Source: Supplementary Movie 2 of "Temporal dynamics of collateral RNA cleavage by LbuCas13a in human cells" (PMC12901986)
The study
The authors deliver purified LbuCas13a protein together with a guide RNA into cultured human cells, and test what happens to RNA and to the cells when the guide matches an RNA the cell expresses.

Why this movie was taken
It is the target-expressing condition of a live-imaging viability test; a companion movie shows HAP1 cells without the target. The cells are HAP1-dEGFP, human HAP1 cells expressing a non-fluorescent EGFP mutant (Y66S), so green is not EGFP. They received LbuCas13a and a dEGFP-targeting guide by iTOP, a protein-delivery method with a 45 min incubation. Red: Annexin V, used as a marker of early apoptosis. Green: CellTox Green, which stains dead cells. Grey appears to be transmitted light. Single panel, 20x objective, one image every 15 min for 20 h; the printed clock runs from 4 h to 24 h post iTOP. No scale bar.

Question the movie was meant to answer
Does the treatment affect the viability of cells that express the target RNA, and if so, when and how does each dye's signal change?

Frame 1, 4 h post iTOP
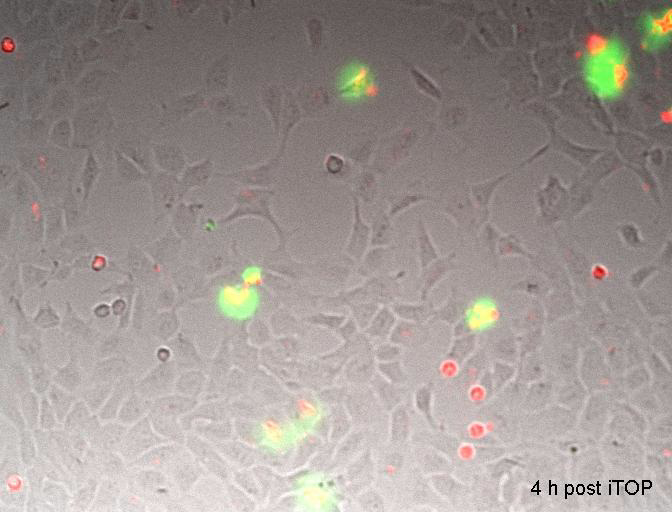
Most of these HAP1 cells, adherent and near-haploid, are still attached and intact 4 h after delivery. They lie flat, with polygonal contacts where crowded and long processes where sparse, and exclude CellTox Green. Inside them, guide-loaded LbuCas13a should be able to pair with dEGFP mRNA. From other work, that pairing activates its HEPN nuclease, which can cut the target and also bystander RNAs; the movie tests whether cells survive this.

The dyes report two steps of death. Healthy cells keep phosphatidylserine on the inner leaflet of the plasma membrane; apoptotic scrambling exposes it to Annexin V. CellTox Green reaches DNA only once the membrane is breached, although Annexin V can then also bind from inside.

A minority is already dying or dead: several small rounded cells carry Annexin V without CellTox, fitting early apoptosis, while scattered clumps carry both and have lost membrane integrity. Faint Annexin V specks on some spread cells may be debris or local exposure. A touching pair of round, unlabelled cells could be finishing division or detaching. These early deaths may reflect iTOP's hyperosmotic stress or routine culture loss; this frame alone cannot assign them to Cas13a.

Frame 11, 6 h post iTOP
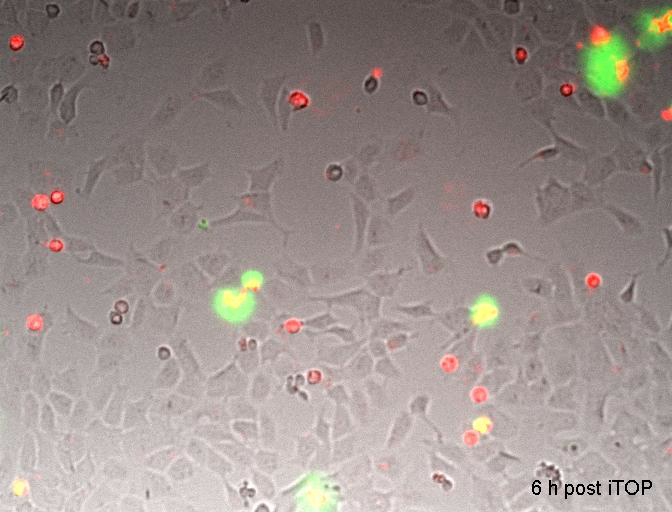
New HAP1 cells are now entering apoptosis, in scattered places rather than as a spreading patch, while most stay attached and exclude CellTox. In the sparse upper region, a cell rounds up, breaks into lobes and becomes strongly Annexin V-positive within about an hour. Several others are shrunken and lobed with little or no Annexin V, so contraction and blebbing seem to precede detectable phosphatidylserine exposure. In apoptosis generally, caspases drive both, through ROCK1-powered contraction (PMC11139034) and scramblase activation.

Membrane rupture comes later: at least two cells that carried only Annexin V at 4 h now also take up CellTox, fitting secondary necrosis. Some bright CellTox clumps have left the field, probably floating debris, so total CellTox area is a poor count of new deaths.

The touching round pair has not respread in 2 h, making normal division less likely. Annexin V-positive bodies rise from about 28 to 38 here, but stay near 29 in the target-free companion, which had the same protein, guide and iTOP. The gap is still small; it leans toward Cas13a RNA cleavage over delayed iTOP stress.

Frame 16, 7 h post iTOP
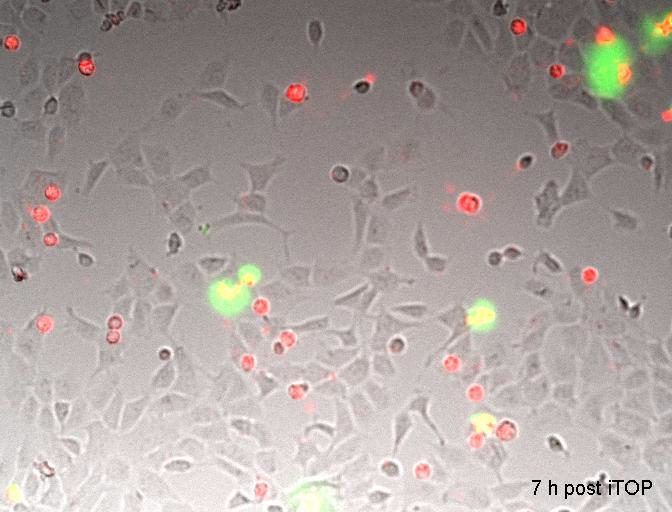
More HAP1 cells are entering apoptosis, and the early steps now run in a consistent order. Cells lose their spread shape, bleb, then round up and expose phosphatidylserine. Several that were lobed with little or no Annexin V at 6 h are now compact, clearly Annexin V-positive bodies, both in the crowded centre and along the lower edge. The vigorous blebbing mostly subsides as label rises, perhaps as actomyosin contraction fails.

The touching round pair gains Annexin V gradually in both cells, which makes death far more likely than division. Yet two other round cells stay unlabelled for the hour, so rounding alone does not date phosphatidylserine exposure.

No new CellTox uptake is clear, and most Annexin V-only cells still exclude it, so membrane rupture lags exposure by more than an hour in many cells. New contractions remain scattered among intact neighbours, probably reflecting cell-to-cell differences in delivered dose or stress tolerance; they do not yet identify Cas13a as the cause.

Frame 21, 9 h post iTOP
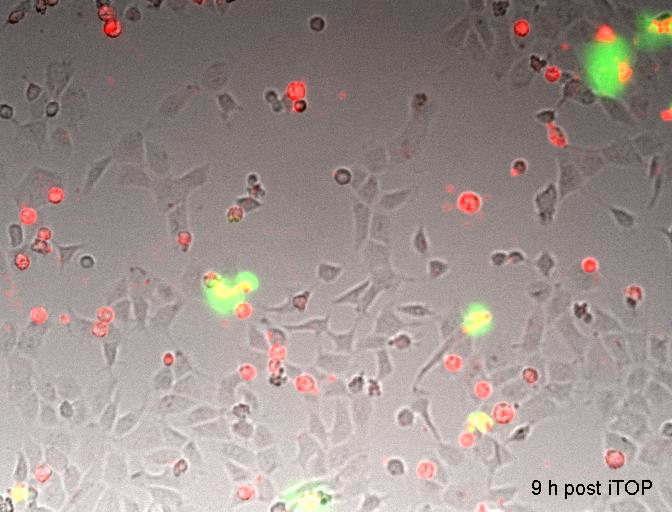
Apoptosis is still recruiting HAP1 cells, now including well-spread cells, though most remain attached. Left of centre, a shrunken cell and a spread one both bleb, then show Annexin V within about 15-30 minutes. Nearby, a long-processed cell retracts and becomes compact and Annexin V-positive. The CellTox on it probably came from debris that its process touched earlier, so it is not secure evidence of rupture.

A small round cell in the lower left, unlabelled at 7 h, gains Annexin V gradually without obvious blebbing, so phosphatidylserine exposure can also follow a quiet delay after rounding. One round cell in the upper centre remains almost unlabelled.

Fresh blebbing in the crowded centre, with little Annexin V yet, indicates that more cells are committing. Most cells already Annexin V-positive at 7 h still exclude CellTox, so exposure continues to outpace rupture. Annexin V-positive bodies have doubled since 4 h, from about 28 to 61, whereas the target-free companion stays near 30 after the same iTOP and enzyme. Delayed iTOP stress alone is therefore an unlikely cause; target-activated Cas13a fits better, and the staggered onset probably reflects damage accumulating at different rates.

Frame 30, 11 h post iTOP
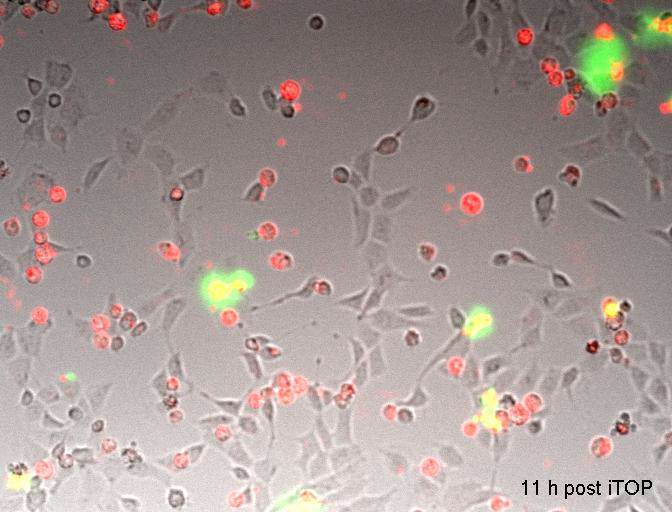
Apoptosis is now thinning the HAP1 sheet. More spread cells die, and many survivors become narrower with looser contacts, perhaps as dying neighbours let go. One flat cell beside an Annexin V-positive spindle shows the sequence clearly. It pulls in within about 15 minutes, blebs while still unlabelled half an hour later, and carries Annexin V by about an hour after contraction. The spindle, tethered to a cluster by a thin labelled strand, is drawn toward this cell and then recoils as it rounds up, so dying cells still bear tension through their adhesions.

Two adjacent spread cells also bleb almost together, but only one is clearly labelled by 11 h.

Membrane rupture can be both late and abrupt. At lower right, a round cell that has carried Annexin V alone since 4 h takes up CellTox within 15 minutes near 10 h and keeps it, after about 6 h sealed. It touches a CellTox-positive clump, but its own outline fills with dye. Near the right edge, a clump with Annexin V alone gains CellTox as quickly near 11 h, although drifting debris could mimic that. Most Annexin V-positive cells still exclude CellTox. At least two round cells remain unlabelled, so rounding alone does not commit a cell to rapid phosphatidylserine exposure.

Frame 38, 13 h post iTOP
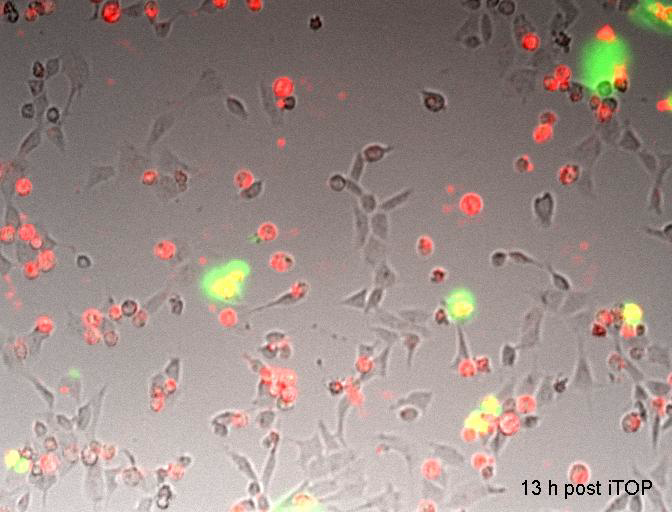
Apoptosis keeps thinning the HAP1 sheet, and long-rounded cells are now entering its active phase. The isolated round cell in the upper centre, almost unlabelled at 9 h, contracts into dark lobes only near 13 h, still without clear Annexin V. Its earlier rounding was therefore probably loss of adhesion, hours before blebbing. Fresh blebbing also appears in the upper-left cluster, while a small lobed cell right of centre gains Annexin V over about an hour.

Two cells joined by a thin strand separate within roughly 30 minutes: one rounds up in isolation and the other draws back toward its cluster, so their link was under tension.

Not every cell is failing. An unlabelled spindle on the right appears to migrate to a dying neighbour and spread beside it, so its motility and adhesion still work.

CellTox stays largely confined to existing clumps, some of which shift position. A round cell in the glow of the large upper-right clump is not secure evidence of rupture.

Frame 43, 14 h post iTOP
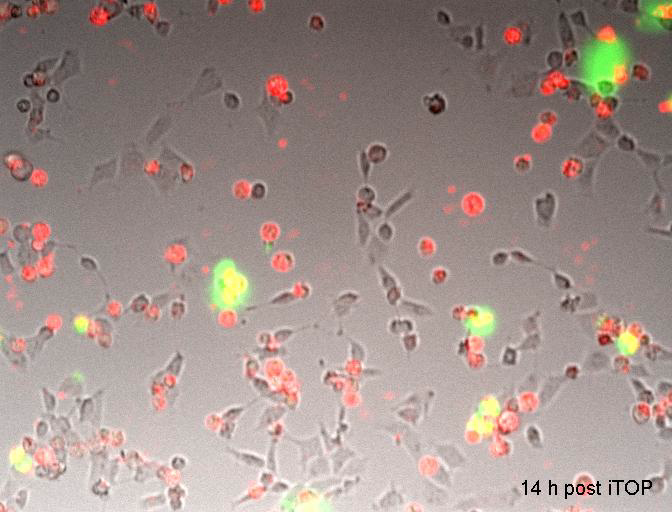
Apoptosis is still claiming HAP1 cells, yet at least one survivor appears to divide. In the lower part of the central chain, a flat, unlabelled cell rounds up smoothly within 15 minutes near 14 h, then by 14.5 h is two equal, unlabelled halves pressed together, without blebs. Smooth rounding followed by symmetric cleavage within about half an hour fits mitosis and cytokinesis, at an ordinary pace, so this cell still makes what division needs, perhaps because it received little active Cas13a.

To the right of centre, one of two adjoining flat cells pulls in within about 15 minutes and is blebbing by 14 h without clear Annexin V, while its partner stays spread. Just below, a cell blebbing at 13 h becomes compact and gains weak Annexin V within about half an hour. The isolated upper-centre cell that lobed near 13 h follows the same course, so its long delay came before execution. Another round cell to its lower right now starts blebbing. Higher in the chain, one member blebs and then shows Annexin V.

CellTox appears abruptly at the edge of an Annexin V-positive cluster on the left, fitting rupture, although arriving debris could look similar. Nearby, an unlabelled rounded cell becomes elongated with a long process, so rounding may be reversible, unless a tether is pulling it out.

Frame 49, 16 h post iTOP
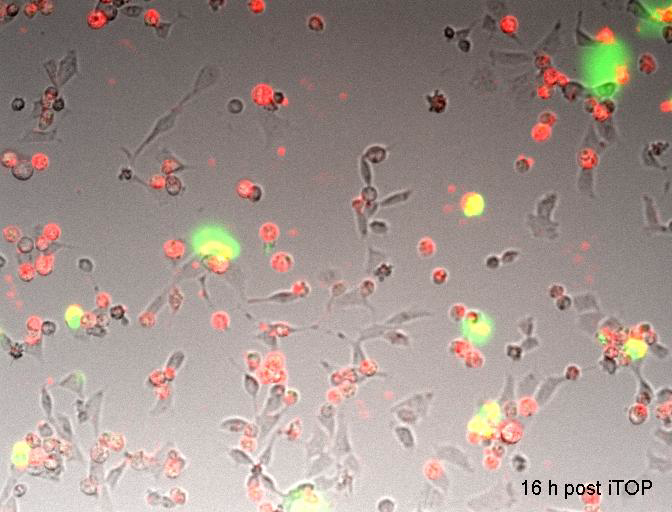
CellTox entry gives the clearest case yet of abrupt secondary necrosis. An isolated, round HAP1 cell right of centre, Annexin V-positive since about 6 h, takes up CellTox within 15 minutes near 15 h and keeps it, after about 9 h sealed. With no clump beside it, membrane rupture is the likeliest cause. Most other Annexin V-positive cells still exclude the dye.

New apoptosis continues among spread cells. In the upper-left group, one flat cell rounds up and blebs beside labelled neighbours; another follows more than half an hour later and is lobed but unlabelled at 16 h. Blebbing can also be long: the isolated upper-centre cell that began near 14 h still blebs at 16 h, yet weak Annexin V has been rising on it since about 15.5 h, so phosphatidylserine exposure can begin while the cortex is still contracting.

Survivors still remodel. The two cleaved halves below the central chain flatten within about 15 minutes and stay spread and unlabelled beside their neighbours, which completes the probable division. A flat cell beside them lengthens into a spindle. The large CellTox clump moves upward, probably dragged by attached cells or drifting, rather than marking new deaths.

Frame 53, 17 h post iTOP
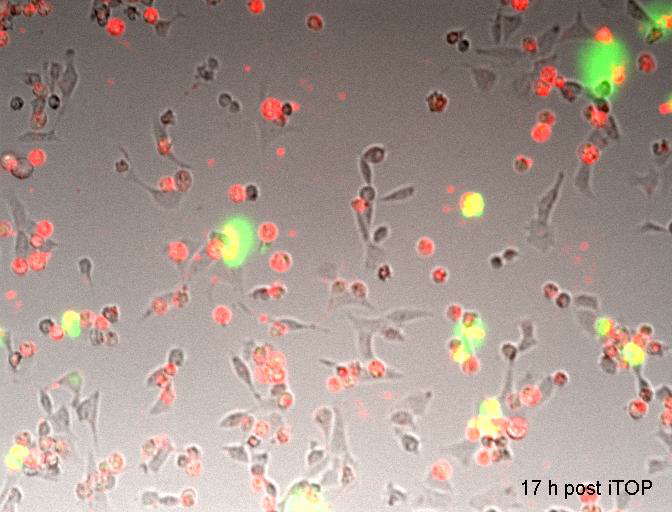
Another HAP1 cell now looks as if it is trying to divide while others die. An isolated, round, unlabelled cell in the upper left lengthens, then within about 15 minutes becomes two smooth, touching round bodies, which fits cytokinesis, although apoptotic splitting is not excluded. Some of the unlabelled round cells I read as loosely attached may therefore have been mitotic.

Nearby, two long cells joined by a thin process fail in sequence. The lower contracts and blebs within about 15 minutes; the process then thins, leaving Annexin V-positive fragments, and the upper cell retracts and is lobed by 17 h. Neither body is clearly labelled yet.

The long-blebbing upper-centre cell keeps gaining Annexin V while its blebs shorten, so exposure here builds gradually over hours rather than switching on.

CellTox now overlaps Annexin V-positive cells in two clusters on the right, probably new ruptures, though shifting clumps could contribute. Most Annexin V-positive cells still exclude it. Some survivors keep spreading and elongating, so the response remains strikingly uneven.

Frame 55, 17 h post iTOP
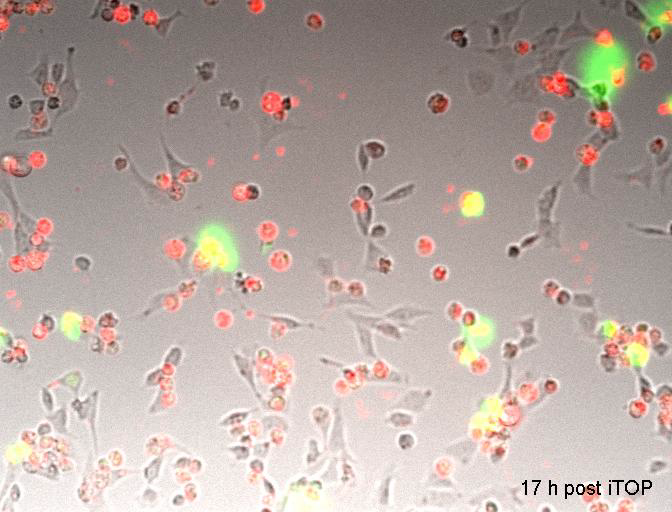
Tension and adhesion are still reshaping the HAP1 sheet as cells die. In the upper left, the lower of the two failing long cells moves toward its partner along an Annexin V-positive strand, so their process had frayed without parting fully. The spread cell below stays flat while its labelled companion shifts down to the neighbouring cluster, suggesting that living cells can drag dying ones.

The long-blebbing upper-centre cell becomes smoother and carries more Annexin V, again fitting bleb collapse as exposure advances. Beside the large CellTox clump, another cell breaks into dark lobes next to a labelled neighbour.

One body of the putative dividing pair turns dark and irregular, which weakens the cytokinesis reading or means a daughter is failing. In contrast, one of two round unlabelled cells right of centre elongates against a spindle, and a lower-edge cell respreads. Elsewhere, a tailed cell rounds up unlabelled within 15 minutes; its fate is open. CellTox clumps shift, but no new rupture is secure.

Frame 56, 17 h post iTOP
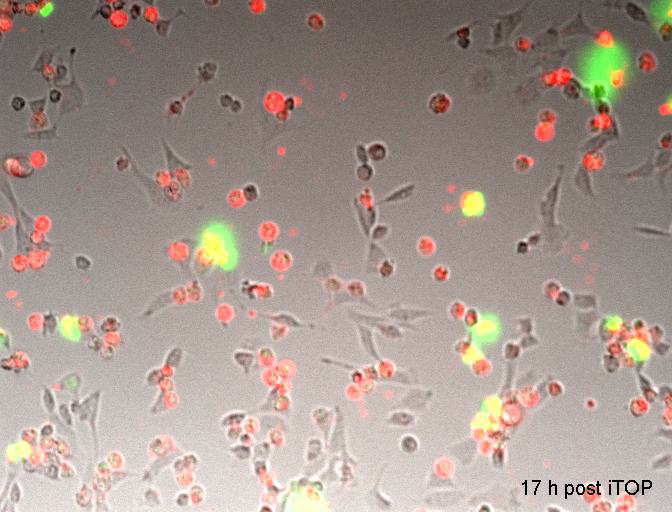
Retraction is still separating HAP1 cells from their neighbours and from the substrate, often before phosphatidylserine is exposed. Right of centre, a short spindle beside a dark round cell pulls in to a small rounded body, and neither carries clear Annexin V. The larger cell next to them stays unlabelled and keeps a tapered, spread shape, so failure stops at that contact for now.

The central chain also comes apart. An elongated member rounds up, while the round cell below leaves its Annexin V-positive neighbour and joins the upper pair, probably drawn there by remaining adhesions. Near the lower centre, a long spindle contracts to a compact, unlabelled body beside a labelled cluster; whether it will bleb is open.

CellTox appears at the edge of the upper-left cluster, fitting rupture of an Annexin V-positive cell, although arriving debris is possible. Most labelled cells still exclude it. The putative dividing pair remains two small, unlabelled bodies that have not respread, so division is still unproven.

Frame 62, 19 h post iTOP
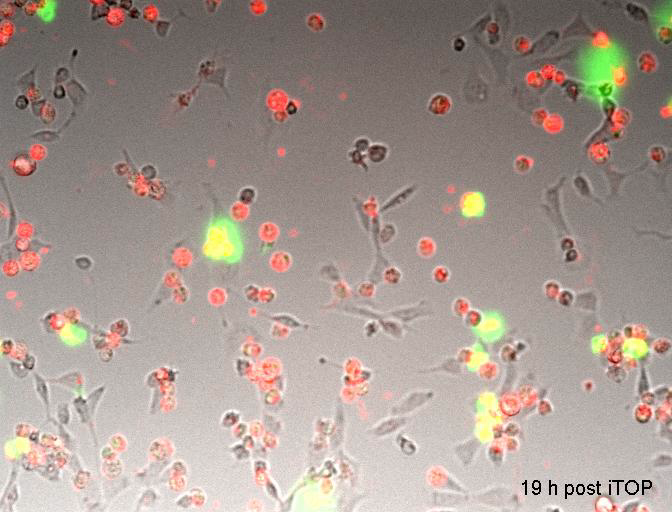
Some HAP1 cells still recover adhesion while others enter apoptosis, now nearly 19 h after delivery. In the upper left, the two small bodies I read as possible daughters become a single outline within about half an hour, and a flat, unlabelled cell is then spread against the lobed neighbour. Completed division now looks unlikely; temporary constriction, or failed cytokinesis followed by reattachment, fits better, though overlapping cells remain possible.

Execution elsewhere is abrupt. Left of the lower centre, an elongated cell held by Annexin V-positive neighbours collapses into dark lobes within about 15 minutes, still without clear label. In the upper-left group, a spread cell rounds up as quickly but stays smooth and unlabelled for about an hour. One of the central trio also becomes irregular, probably starting to bleb.

Survivors near the lower centre lengthen into spindles, and a long-lived round cell beside them elongates, either dividing or failing. CellTox clumps rearrange without secure new rupture, so most Annexin V-positive cells remain sealed.

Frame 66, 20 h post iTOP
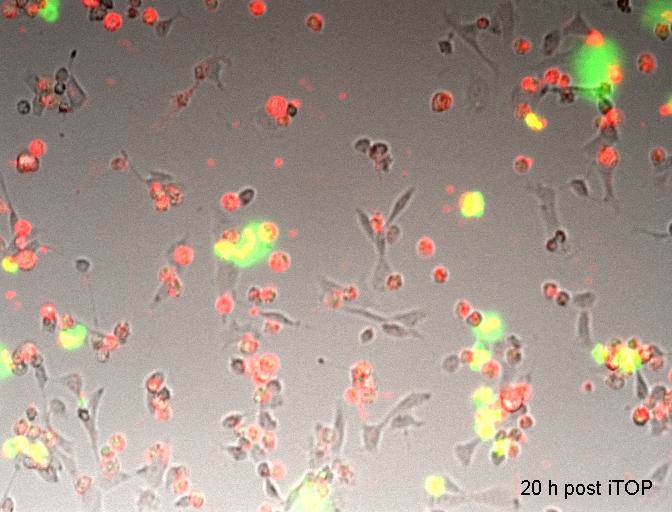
Membrane rupture is catching up with phosphatidylserine exposure. At least five HAP1 cells that excluded CellTox at 19 h are permeable by 20 h: one in the left-edge cluster, one in the lower-left cluster, one of a group below the large upper-right clump, a round cell beside a flat neighbour at lower right, and one at the foot of the long cluster above it. Each already carried Annexin V. Several switch within about 15 minutes, while the left-edge cell brightens over 15-30 minutes and keeps the dye. Because the dye appears on cells already in place, secondary necrosis fits better than drifting debris. Most labelled cells still exclude CellTox, so rupture timing probably varies with how far each cell's membrane and energy reserves have failed.

Recovery continues beside this. A small rounded cell at lower centre appears to flatten against two spindles, and a round unlabelled cell above the left-centre clump seems to respread on its labelled neighbours, although overlap is possible. The isolated tethered cell on the left stays round and unlabelled throughout, again showing that rounding does not force rapid execution.

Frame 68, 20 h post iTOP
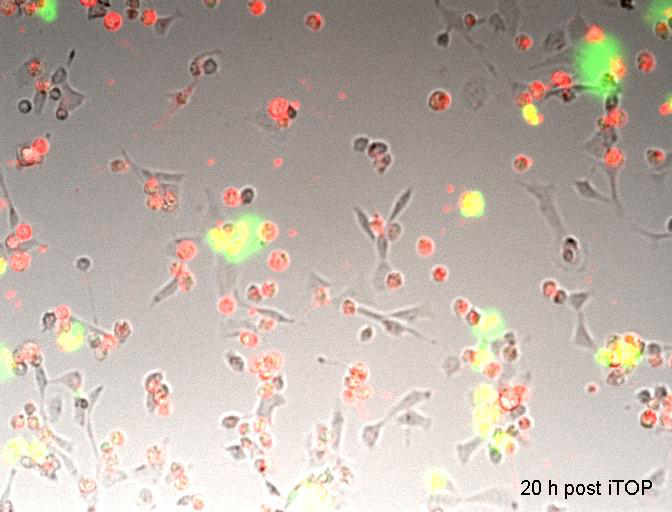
Recovery of adhesion proves temporary in some HAP1 cells. The flat, unlabelled cell that had spread against its lobed neighbour in the upper left rounds up within about 15 minutes, so its spreading near 19 h did not mark lasting recovery. It shows no clear Annexin V or blebbing, and could be retracting or entering mitosis.

Other survivors are extending. Right of centre, a small unlabelled cell lengthens into a spindle and two touching cells become flatter and tapered, which requires working actin and adhesions. A neighbouring flat cell now appears to reach under or around a dark, lobed body; contact is likely, but engulfment cannot be inferred. Near the centre, an Annexin V-positive cell parts from its partner and joins a spindle's end, probably dragged there.

No new CellTox uptake is secure. The positive cell at the left edge is leaving the field with its cluster, and the paler dyes largely reflect brighter transmitted light, so neither means death is reversing.

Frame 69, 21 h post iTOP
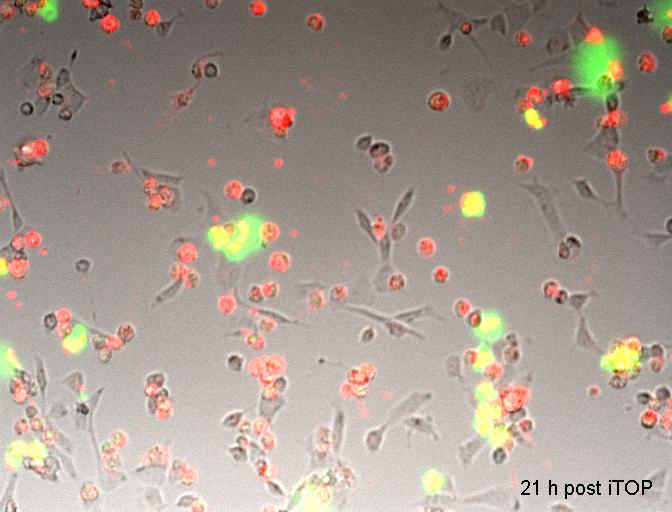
Attachment is still in flux among the surviving HAP1 cells, while dye entry is nearly static. A tapered, unlabelled cell left of the lower centre rounds into a compact body without clear Annexin V, so retraction again precedes any detectable phosphatidylserine exposure. The opposite occurs at the upper right, where a small round cell lengthens and flattens, which needs working adhesions.

Dying cells still move passively. The left-edge Annexin V-positive cluster shifts along its attached spindle, which now stands more clearly apart, and the labelled cell that had joined a central spindle's end leaves it for another labelled cell. That attachment was therefore weak or temporary. Right of centre, the dark body now shows as two bodies at the flat cell's tip rather than surrounded by it, arguing against engulfment.

No new CellTox uptake is secure, and most Annexin V-positive cells still exclude it. The stronger-looking Annexin V partly reflects dimmer transmitted light, so it cannot be read as a wave of new exposure.

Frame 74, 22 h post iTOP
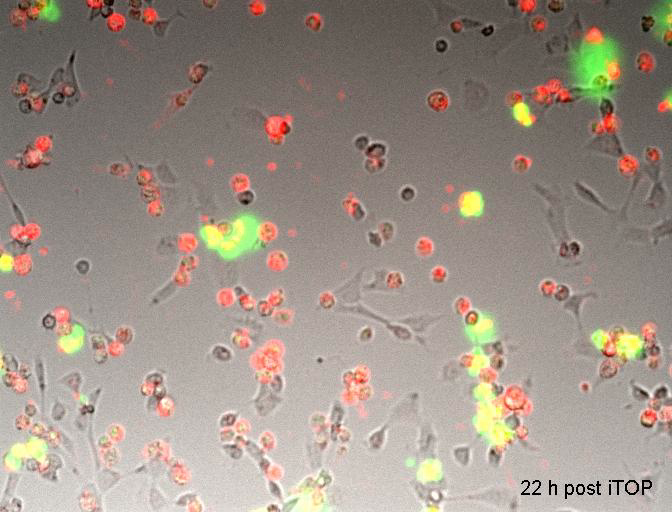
Loss of adhesion now reaches the central spindles, some of which had been surviving and elongated. The branched group comes apart within about 30 minutes. One arm becomes an isolated, smooth, round, unlabelled cell, and the others shrink to small bodies, one still joined to an Annexin V-positive neighbour. Lower left of them, a long cell contracts within 15-30 minutes into a dark, lobed body drawn up against labelled cells, more like apoptotic execution. At the top, right of centre, one spread cell rounds smoothly and another is reduced to a small dark body, both without clear Annexin V.

Other HAP1 cells still have working actin and adhesions. At the right edge, unlabelled cells spread and extend long processes, and left of centre a flat cell emerges from beside or beneath a labelled one. Such opposite fates this late probably reflect uneven dose or stress tolerance.

The CellTox-positive right-hand cluster mostly rearranges, and a small new CellTox spot near the lower edge could be debris, so no new rupture is secure.

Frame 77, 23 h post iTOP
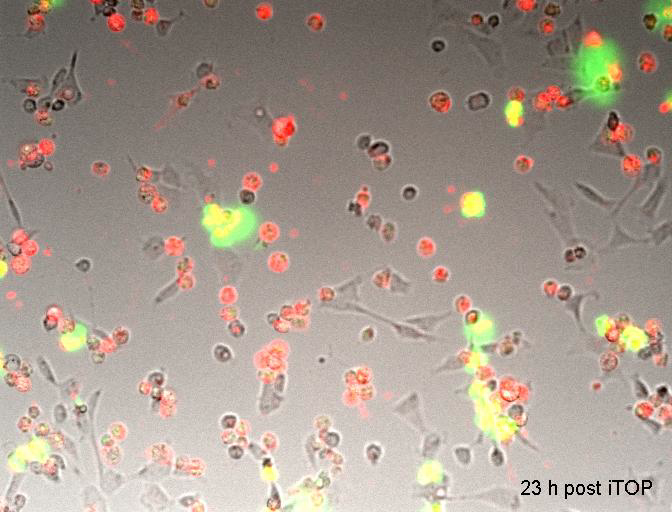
Membrane rupture reaches at least one more cell, while other HAP1 cells still reshape. Near the lower edge, a cell carrying only Annexin V takes up CellTox within about 15 minutes beside a dark, unlabelled body. This fits abrupt secondary necrosis, though debris from the nearby CellTox clump is possible. Most Annexin V-positive cells still exclude the dye.

A flat, unlabelled cell in the upper right-centre rounds smoothly within about 15 minutes, stays round, and is oblong by 23 h. This suits mitotic rounding, perhaps entering anaphase, but early retraction is not excluded, and no second cell has formed. To the right of the lower centre, a tailed cell becomes a spindle, then retracts to a round, unlabelled body; its flat neighbour stays attached.

Left of centre, a lobed, spread cell collapses and shifts with its labelled companion to form a short chain, so adhesions still transmit pull. Flat survivors emerge around the nearby CellTox clump, showing that dead material above does not force neighbours to detach.

